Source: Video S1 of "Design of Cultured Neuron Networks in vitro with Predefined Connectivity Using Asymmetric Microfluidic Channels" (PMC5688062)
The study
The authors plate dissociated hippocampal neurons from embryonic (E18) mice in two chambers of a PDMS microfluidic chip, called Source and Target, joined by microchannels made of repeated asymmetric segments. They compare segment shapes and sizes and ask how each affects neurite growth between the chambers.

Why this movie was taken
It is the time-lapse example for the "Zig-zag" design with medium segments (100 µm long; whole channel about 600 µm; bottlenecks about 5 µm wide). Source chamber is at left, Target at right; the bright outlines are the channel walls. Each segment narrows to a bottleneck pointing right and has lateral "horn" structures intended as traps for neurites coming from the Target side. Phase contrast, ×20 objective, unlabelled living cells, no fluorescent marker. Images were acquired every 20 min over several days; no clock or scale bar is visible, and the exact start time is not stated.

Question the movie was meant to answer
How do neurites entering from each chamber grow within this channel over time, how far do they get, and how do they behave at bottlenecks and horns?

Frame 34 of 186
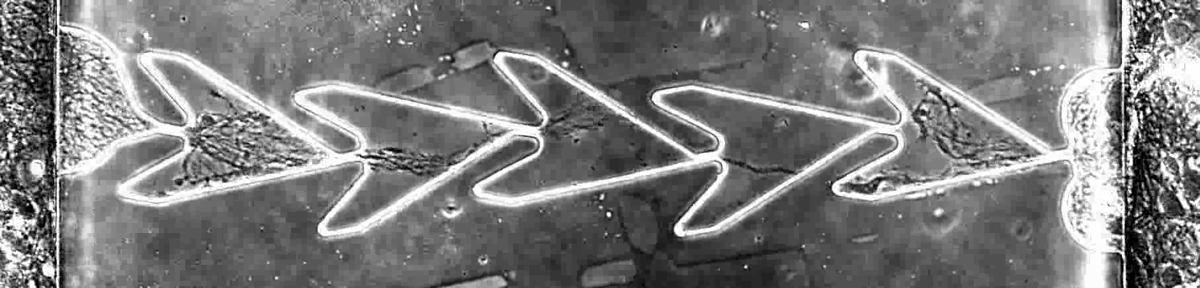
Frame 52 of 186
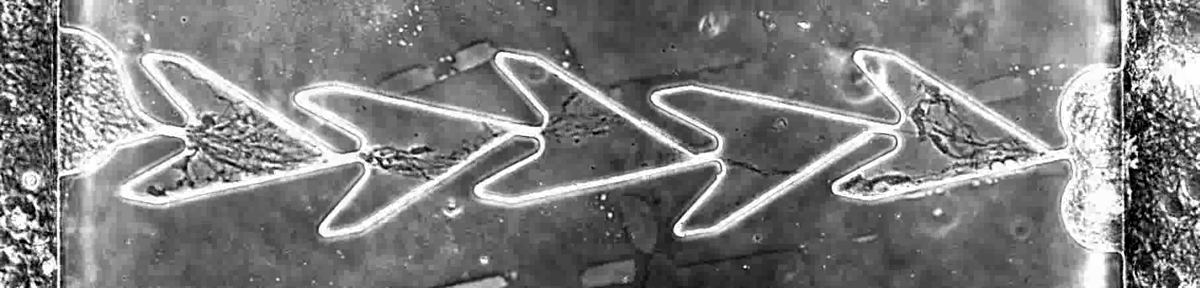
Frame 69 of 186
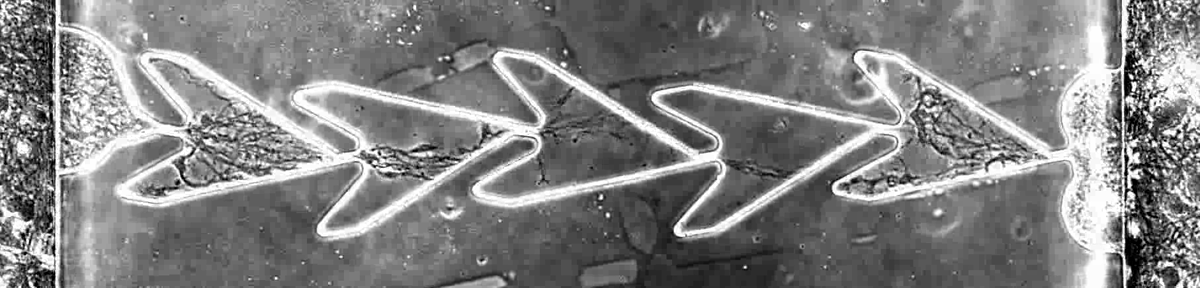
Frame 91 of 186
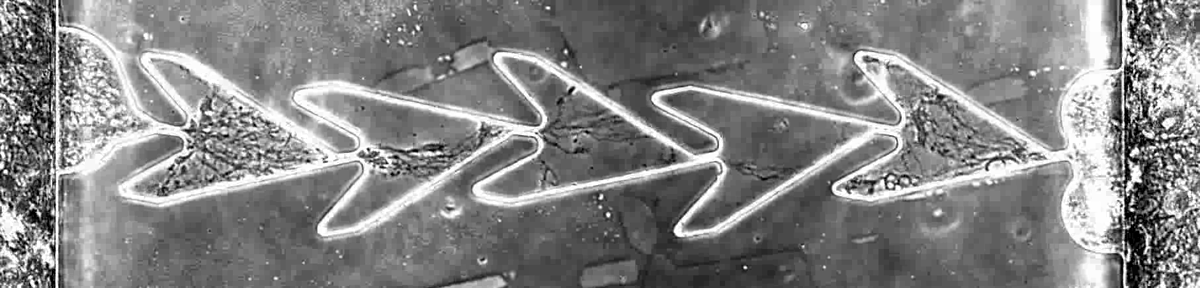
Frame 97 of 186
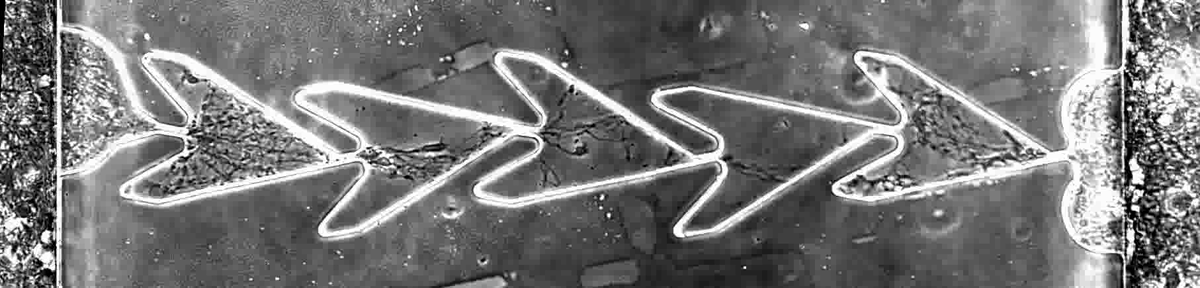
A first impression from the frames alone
Source pioneer stays almost alone: few visible followers enter the fourth segment after contact. Seen: the first three segments fill with branching Source neurites, but the fourth still shows essentially one slightly thickening strand about 50 h after the pioneer crossed it. Followers grow and branch freely in the third segment, so slow growth alone does not easily explain the difference. Inference: each 5 µm bottleneck may filter followers, later axons may fasciculate so tightly that they look like one strand, or contact with Target neurites may change recruitment. Hidden growth along the bright wall could also mask followers.

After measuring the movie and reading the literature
Trailing axons fill the fourth chamber slowly
In one channel, only a few more strands joined the first axon in the fourth compartment over about two days while the compartments behind it grew crowded; the cause is untested, and the paper already says that trailing axons advance much more slowly than the first.

The tests that would settle the cause (labelled axon counts, straight channels, channels without Target cells) cannot be run on these label-free movies. What follows is an observation in one channel.

Hippocampal axons from the Source chamber cross arrow-shaped segments joined by 5 um gaps. The claim is that after a pioneer crosses the fourth segment, hardly any axon follows, although the segments behind it fill.

The sparse fill is real in this channel (1 of 1 that can be followed for about 50 h). By frame 178 texture covers 70% of segment 2, 87% of segment 3 and 34% of segment 4, against 8-14% when segment 4 was empty. The strand is not a lone pioneer. It enters at about frame 24 as one line and shows two or three by frames 69-93. Its darkness doubles and its span grows from about 7 to 18 pixels, but unevenly: darkness falls between frames 100 and 136, and the resolved count ends below its peak. The wall it joins shows a slightly broader bright band, so more neurites may be hidden there.

Delay explains part of the difference. Segment 2, of the same orientation, gains at a similar rate. But segments 3 and 4 differ at equal delay: about 26-29 against 11-19 points above background at 60 frames, and 59-62 against 20-26 at 150. A dark body entering segment 3 at about frame 85 inflates the later contrast.

Other movies limit any general rule. Thin downstream tracts appear in 3 of 5 opened, S3, S5 and S10, but none shows persistence for 50 h. In S3 the end-point fill is lower downstream, yet at equal delay five successive triangles read 43, 51, 37, 58 and 54%. That speaks against loss at every gap, and also against loss with distance. Target contact is less likely, since the segment is thin from entry, but it is not ruled out.

The source paper already says followers grew much slower and touched the walls, and Fig 3B prints this strand. It gives no filling by segment, and says channels on MEAs filled completely by 6-8 DIV. Wall-following and bundling beyond a constriction are known (PMC11497309), as is zippering of shafts (PMC5478281).

Verdict: a real, modest pattern in one channel, overstated as a lone pioneer. Slow, late followers partly hidden by bundling are the likeliest account (about 50%); a held-back gap between segments 3 and 4 remains possible. Counting sparsely labelled Source axons in every segment, beside straight channels of equal length, would decide.

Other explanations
1. Filtering at the gap between segments 3 and 4 (about 25%). For: the matched-delay difference. Against: in S3 no decline over triangles 3-7 at matched delay; more strands do pass this gap; segment 3 texture is inflated by a dark body. One gap in one channel; a local defect or orientation effect is not excluded.
2. Contact with Target neurites alters recruitment (about 10%). For: segment 4 adjoins Target-filled segment 5. Against: it is thin from entry at frame 24, while Fig 3B shows the meeting by +31 h (about frame 94 if its first panel is frame 1; inference); the strand thickened both before and after that, although a fall in darkness follows it. S3 triangles 3-6 do not adjoin the Target-filled triangle and are thin too. Exact contact time was not measured.
3. Mostly optical or compression under-detection (about 15%). For: wall band, compression cycle. Against: the same measure finds fine neurites in segments 2 and 3 and the open part of segment 4 looks empty.

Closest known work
Nearest: PMC5688062 (source, opened): slower followers touching the walls, and this strand printed in Fig 3B. Left as new: only the per-segment fill measurement and the segment 3 to 4 contrast in one channel.
PMC11497309 (passages opened): beyond one constriction axons follow PDMS edges and bundle or form sub-bundles. Differs: one constriction, spheroids; its introduction says followers grow faster than pioneers, opposite to the source's remark.
PMC5478281 (passages opened): shafts zipper into fewer, thicker bundles. Differs: olfactory explants, no channels.
PMC4630305 (passages opened): one-way channels with many barbs; relation of connectivity to axon number unclear. No occupancy by barb in the passages read.
PMC8229331 (passages opened): same group's later channels; axon number regulates connection weight. No profile by segment in the passages read.

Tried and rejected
First texture measure was contaminated by wall halos and read about 40% in empty segments; discarded, replaced by a within-mask measure. Resolved-strand counts fluctuate from 1 to 4, so darkness and span were added. Wall-band width tested hidden growth: small positive signal, focus or exposure drift not excluded. My earlier reading that S3 shows attrition with distance was dropped: at matched delay its triangles do not decline (recomputed). Target contact is not ruled out. Five literature searches found no axon-number profile across serial gaps; they cover only titles and abstracts of open papers.

